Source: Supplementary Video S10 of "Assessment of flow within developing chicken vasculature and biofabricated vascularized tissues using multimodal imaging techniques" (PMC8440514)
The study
The authors grow chick embryos without their shell in a transparent PDMS artificial eggshell, and use colour imaging, laser speckle contrast imaging and side-stream dark field (SDF) microscopy to map blood vessels and blood flow as the vasculature develops.

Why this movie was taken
It is the SDF part, used to see individual vessels and the erythrocytes in them at several places in the network. The paper reports SDF on embryo development day 4. The embryos are unmanipulated (Dekalb white eggs) and no fluorescent marker is described; SDF uses LED light, and a capped probe touches the sample surface. Blood vessels appear red on a yellow to orange background. Eight recordings play together in two rows of four. Top row labels give the location: vascular crowded region, close to the heart, away from the heart, outer boundary. Bottom row panels carry the authors' own labels for vessel or flow type. A printed clock runs from 0.00 to 12.01 s. Scale bars 100 µm.

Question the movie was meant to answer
How do erythrocytes move within individual vessels, and do vessel structure and movement differ between locations?

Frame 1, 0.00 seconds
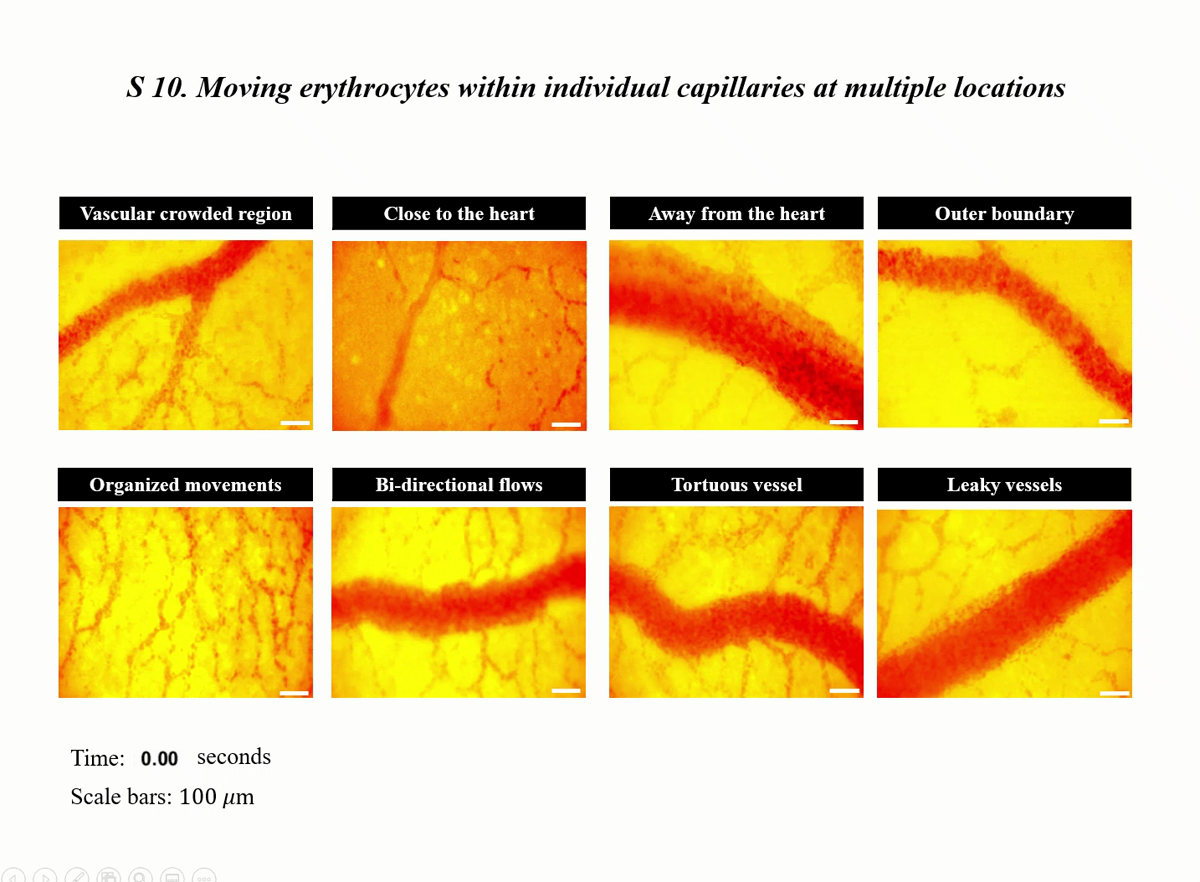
The blood vessels of a day-4 chick embryo, probably mostly those spread over the yolk, carry blood driven by the young heart. Vitelline arteries normally feed a fine capillary plexus, where gases and yolk nutrients are exchanged, and veins return the blood. At this age the circulating cells are mainly primitive, nucleated erythrocytes. Their haemoglobin absorbs the LED light, so SDF reveals the blood column rather than the vessel wall, and a vessel empty of cells would be nearly invisible.

The network is already perfused and hierarchical. Trunks roughly 100–250 µm wide hold so many erythrocytes that they merge into a dense column, while plexus channels carry cells as beaded, near-single files. In the crowded region, a packed trunk joins a sparser branch in which individual cells can be resolved. The field labelled "organized movements" consists of roughly parallel, interconnected capillaries surrounding avascular tissue islands. Near the heart, a slender vessel lies in more strongly absorbing tissue, perhaps because of blood or tissue outside the focal plane.

This single frame cannot show flow speed or direction, tell arteries from veins, or confirm bidirectional flow or leakage. The following seconds should show whether cells stream steadily, pulse with the heartbeat, or stall, and whether this differs between sites.

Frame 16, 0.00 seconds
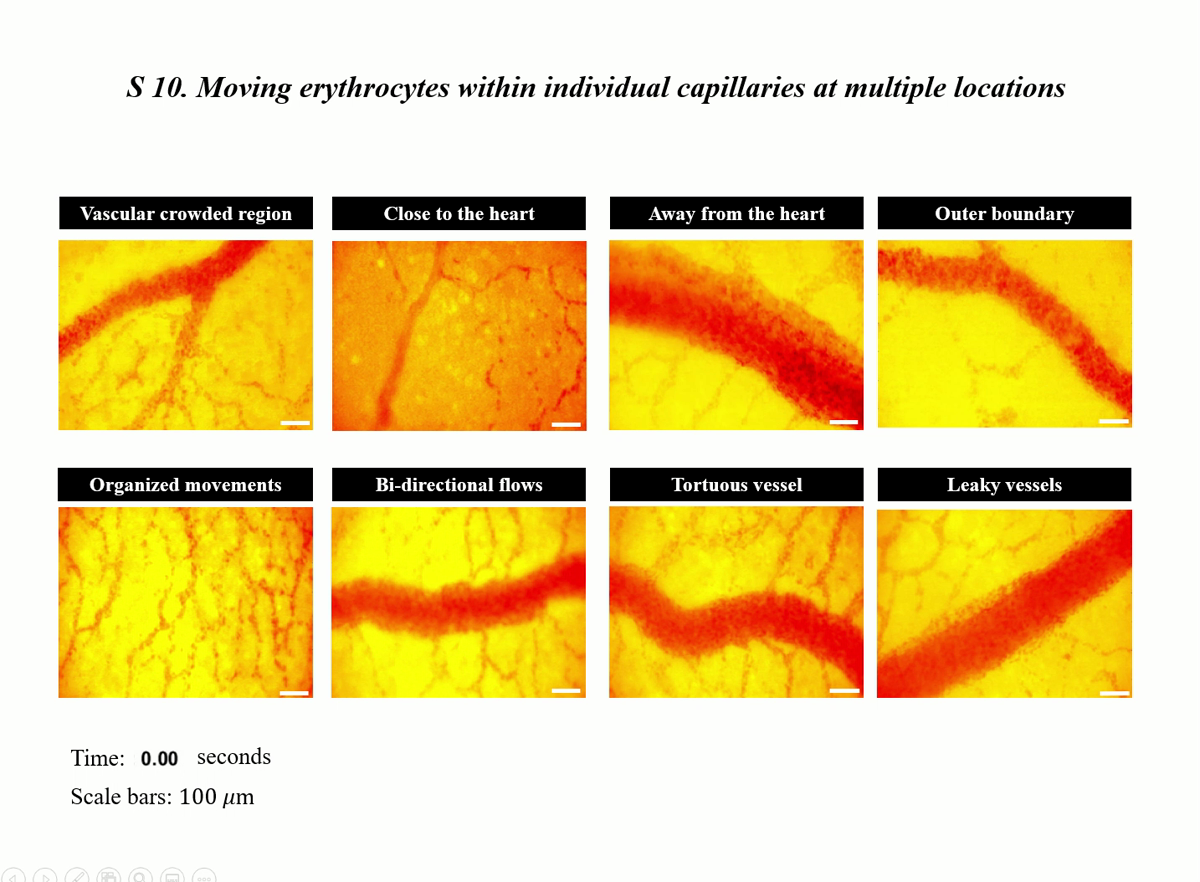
The erythrocytes hold the same positions in all eight fields, and the printed clock has not left 0.00 s, so the recordings have almost certainly not started playing. This stillness says nothing about the circulation: it isn't evidence of stalled flow or of a pause between heartbeats, and no speed, direction or pulse can be read yet.

The held image does show one feature worth following. In the trunk away from the heart, a densely packed band of erythrocytes runs alongside a paler, sparser band. This could be two streams from different tributaries sharing one lumen, since flow in vessels this small is generally laminar and joined streams mix slowly. It could equally be two vessels lying side by side or overlapping in depth. Once the cells move, shared direction and exchange of cells between the bands would favour a single lumen, while opposite directions would point to separate vessels.

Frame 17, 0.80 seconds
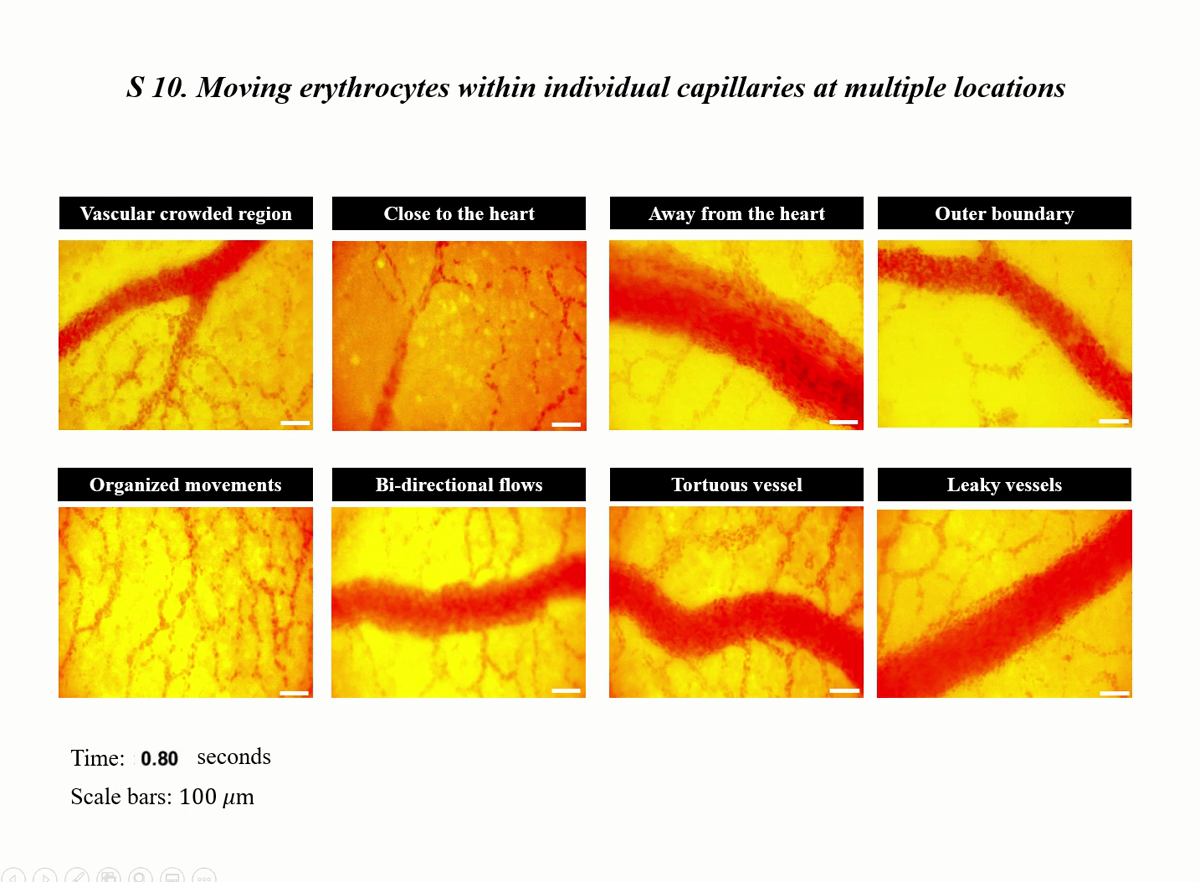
Erythrocytes are now moving through vessels whose courses stay the same. Near the heart, the smooth column in the slender vessel has become granular, with pale gaps near its upper junction and single cells resolved in the branches above. The lower column absorbs about as much light as before, so it probably holds a similar load, and what has changed is how well its cells can be resolved. Slower flow at this instant would do that, because fast cells smear into an even column during exposure. The held opening images are also paler and softer than the playing ones, so image contrast contributes. A span of 0.8 s should cover one or more heartbeats, and two views cannot establish a rhythm.

In the crowded region, erythrocytes pick out fine channels around the side branch more clearly, which the same gain in contrast could explain. The trunk away from the heart shows streaks parallel to its walls, consistent with laminar streams but not proof of one lumen. Direction, including the labelled bidirectional flow, is unreadable from two such separate moments, and no erythrocytes are seen escaping from the "leaky" vessel.

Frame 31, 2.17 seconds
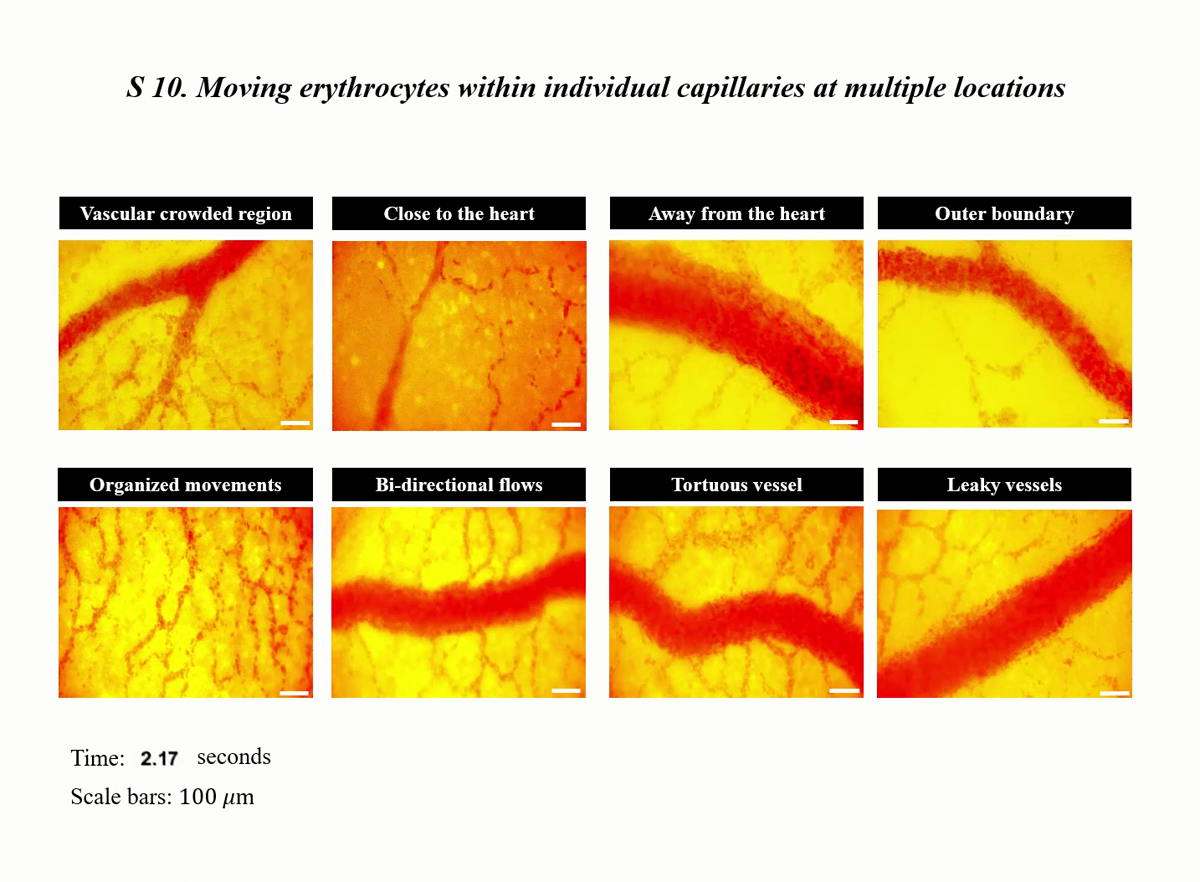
Blood reaches the side branch of the crowded region in surges, while the capillaries keep a steadier stream. Its erythrocytes jump ahead at about 1.5–1.8 s, almost hold their places until about 2.07 s, then jump again. Between jumps they creep away from the trunk, so this branch probably feeds the fine channels beyond it. Stop-and-go delivery is expected in an artery driven by a beating heart.

Elsewhere cells can be followed from view to view. The parallel capillaries of the plexus all carry blood the same way, at roughly 50–150 µm/s, which fits the label "organized movements". Below the trunk away from the heart, capillary cells move into the trunk, so that vessel probably collects blood as a vein.

Near the heart, the slender vessel's lower column keeps a similar load while its grain and the clumps in the side branches are replaced from one view to the next, within about 0.1 s. The broken column at 0.80 s was therefore a momentary arrangement of fast-moving cells, not a blockage. In the paler stream away from the heart, streaks and resolvable cells alternate. No erythrocyte escape is seen.

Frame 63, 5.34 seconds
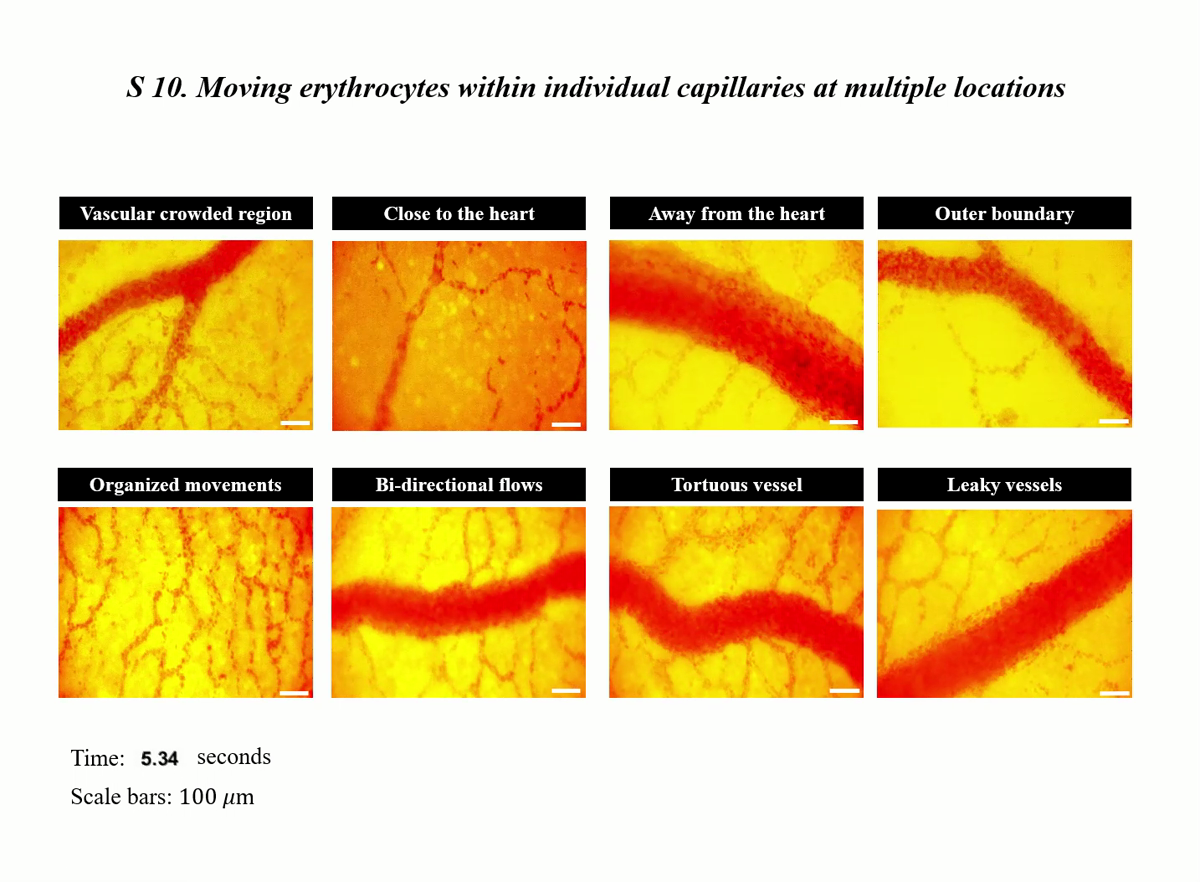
In the field labelled bidirectional, capillaries on opposite sides of the large vessel carry erythrocytes in opposite directions, and both sets empty into it. Their cells advance at roughly 70–85 µm/s, while cells at both margins of the large vessel move together one way along it, at a few hundred µm/s. Opposing flow thus exists between its tributaries, not visibly within the trunk, and the large vessel is probably a collecting vein. Whether the authors' label means this convergence isn't stated.

In the crowded region, the side branch keeps its stop-and-go supply: its cells hold from about 3.6 to 3.8 s and again from 4.1 to 4.4 s, with a jump after each hold. Cells in the parent trunk keep moving during these holds, so the pause isn't a frozen image. The surges are probably heartbeats.

Near the heart, the lower slender column carries much the same load throughout, and its patchiness is renewed at every view. Flow there is too fast to follow cell by cell, so neither batches nor unequal sharing at junctions can be read from it. At the outer boundary, trunk cells move at about 170 µm/s and stay individually visible. No growing cloud appears beside the "leaky" vessel.

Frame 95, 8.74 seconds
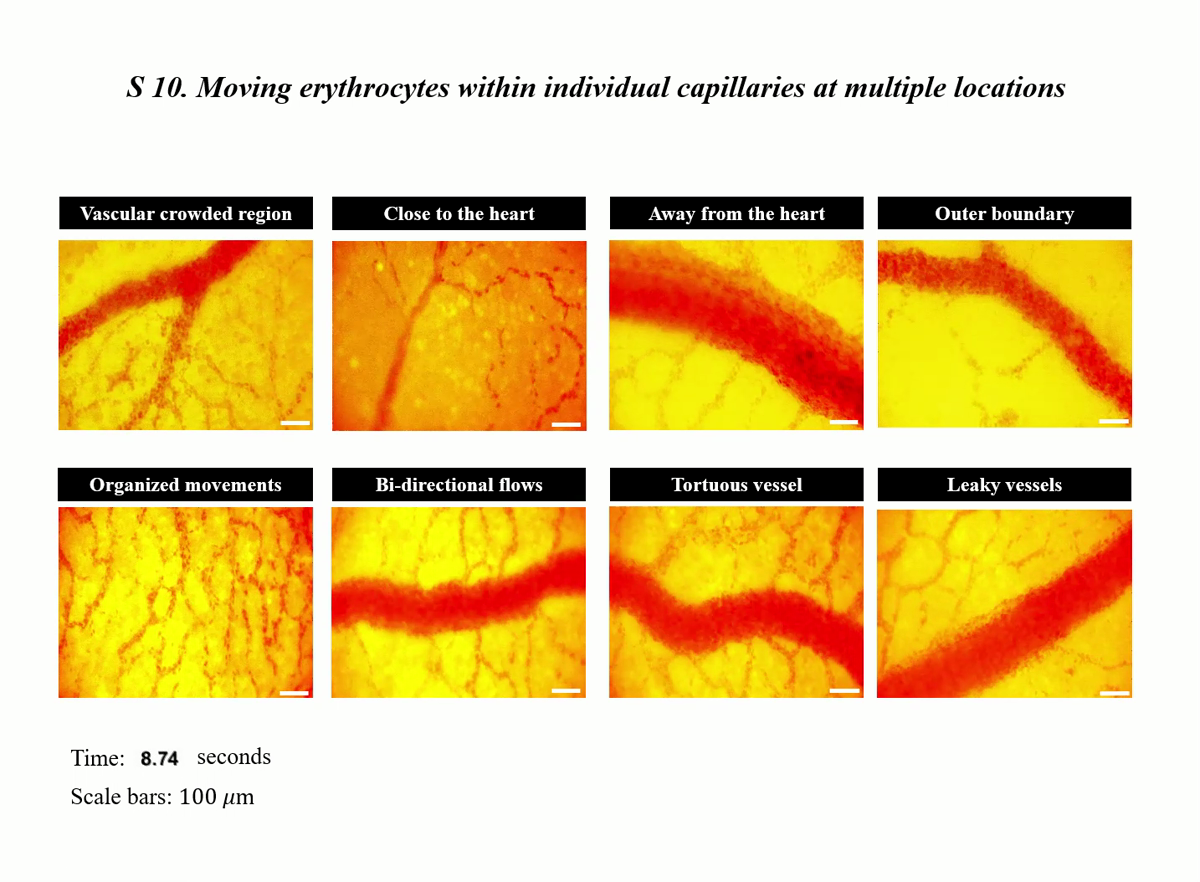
The embryo's circulation keeps the same pattern: pulsed supply through a branch of the crowded region, and steadier capillary drainage into the large vessels elsewhere. The side branch has now held and jumped repeatedly, about 1.6 times a second. That is slower than the roughly 0.37 s cycle measured in vitelline arteries of younger, HH16–19 embryos (PMC4994943), perhaps because this embryo had cooled, though not every jump need be a heartbeat.

Around the tortuous vessel, capillaries on both sides carry cells into it at roughly 100–190 µm/s, so this bent vessel is probably also a vein. Its bends do not change. In the "leaky" vessel, the granular cells at its edges travel along the wall at a few hundred µm/s rather than outward, and the tissue beside it does not darken. They are probably circulating cells in the thin margin of the blood column.

At the outer boundary, the trunk's cells move at about 170 µm/s, but those in the thin side capillaries creep toward it at only about 10 µm/s, as expected where pressure is low. Near the heart, the slender vessel looks smoother than at 5.34 s, yet its lower column's load is essentially unchanged, so this is not a refilling.

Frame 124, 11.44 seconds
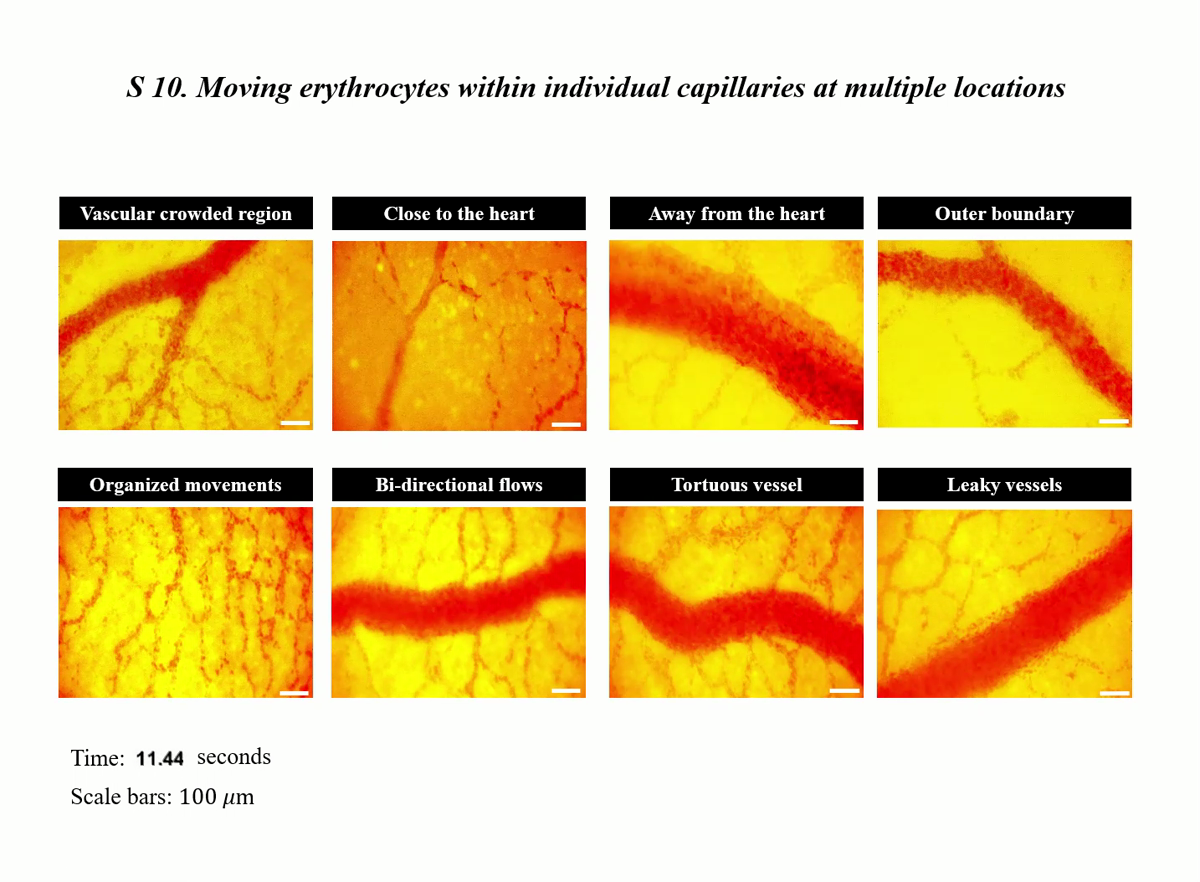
The trunk away from the heart has not changed its inflow, although its paler stream suddenly looks wider and thinner at 11.44 s. This recording starts over at that moment with its pale opening image, the one held at 0.00 s, so the jump is not a shift between streams. Up to 11.38 s both margins of the trunk and the boundary between the streams had drifted together by about 25 µm, as tissue or probe movement would cause, and the paler band kept its width.

Before the break, the paler stream and the dense stream moved the same way along the trunk, the paler one at roughly 400 µm/s and the inner margin of the dense side more slowly. Shared direction argues against two vessels with opposing flow and favours laminar streams in one lumen.

Near the heart, the slender vessel's lower column keeps its load and the side-branch clumps are replaced at each view. In the crowded region, the side branch continues to hold and surge. At the outer boundary, trunk cells keep moving at about 170 µm/s. The capillaries on opposite sides of the vessel labelled bidirectional still empty into it, and no erythrocyte cloud grows beside the "leaky" vessel.

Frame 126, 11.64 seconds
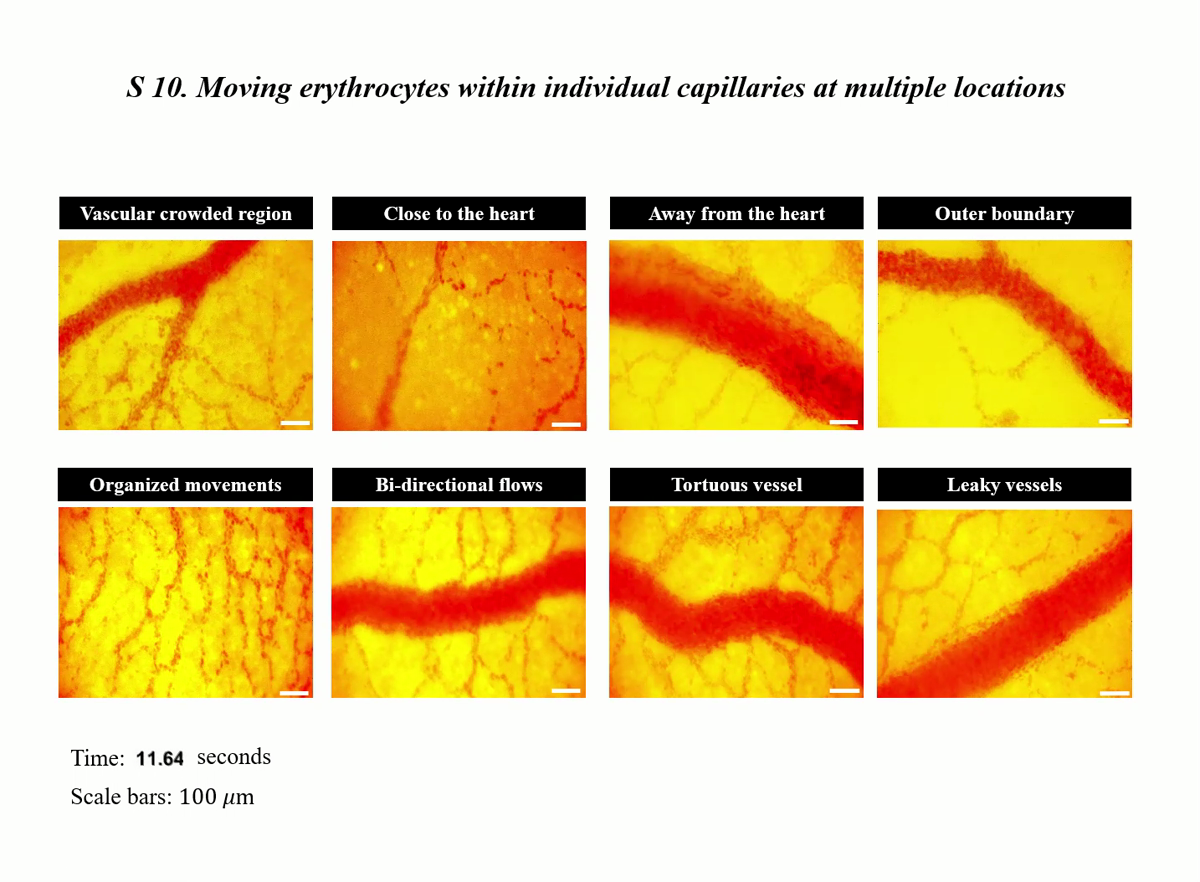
The trunk away from the heart is back to its ordinary two-stream flow, and the change across these 0.2 s probably isn't a cardiac surge. Its recording has just started over with a paler opening image, and by 11.64 s the whole field has regained contrast. Wall-parallel streaks now show in the paler stream, as moving cells would produce, but the comparison with 11.44 s mixes flow with image quality, so no acceleration can be claimed. The paler band's apparent widening has gone, which fits an opening-image effect.

Near the heart, cell clumps in the fine branches regroup and stay crisp while the slender vessel's lower column holds a similar load. Crisp clumps suggest relatively slow flow at this instant, although cells there are normally replaced between views. The recordings play independently, so timing in one field cannot be set against another. In the "leaky" vessel, cells still line the edge without a spreading cloud.

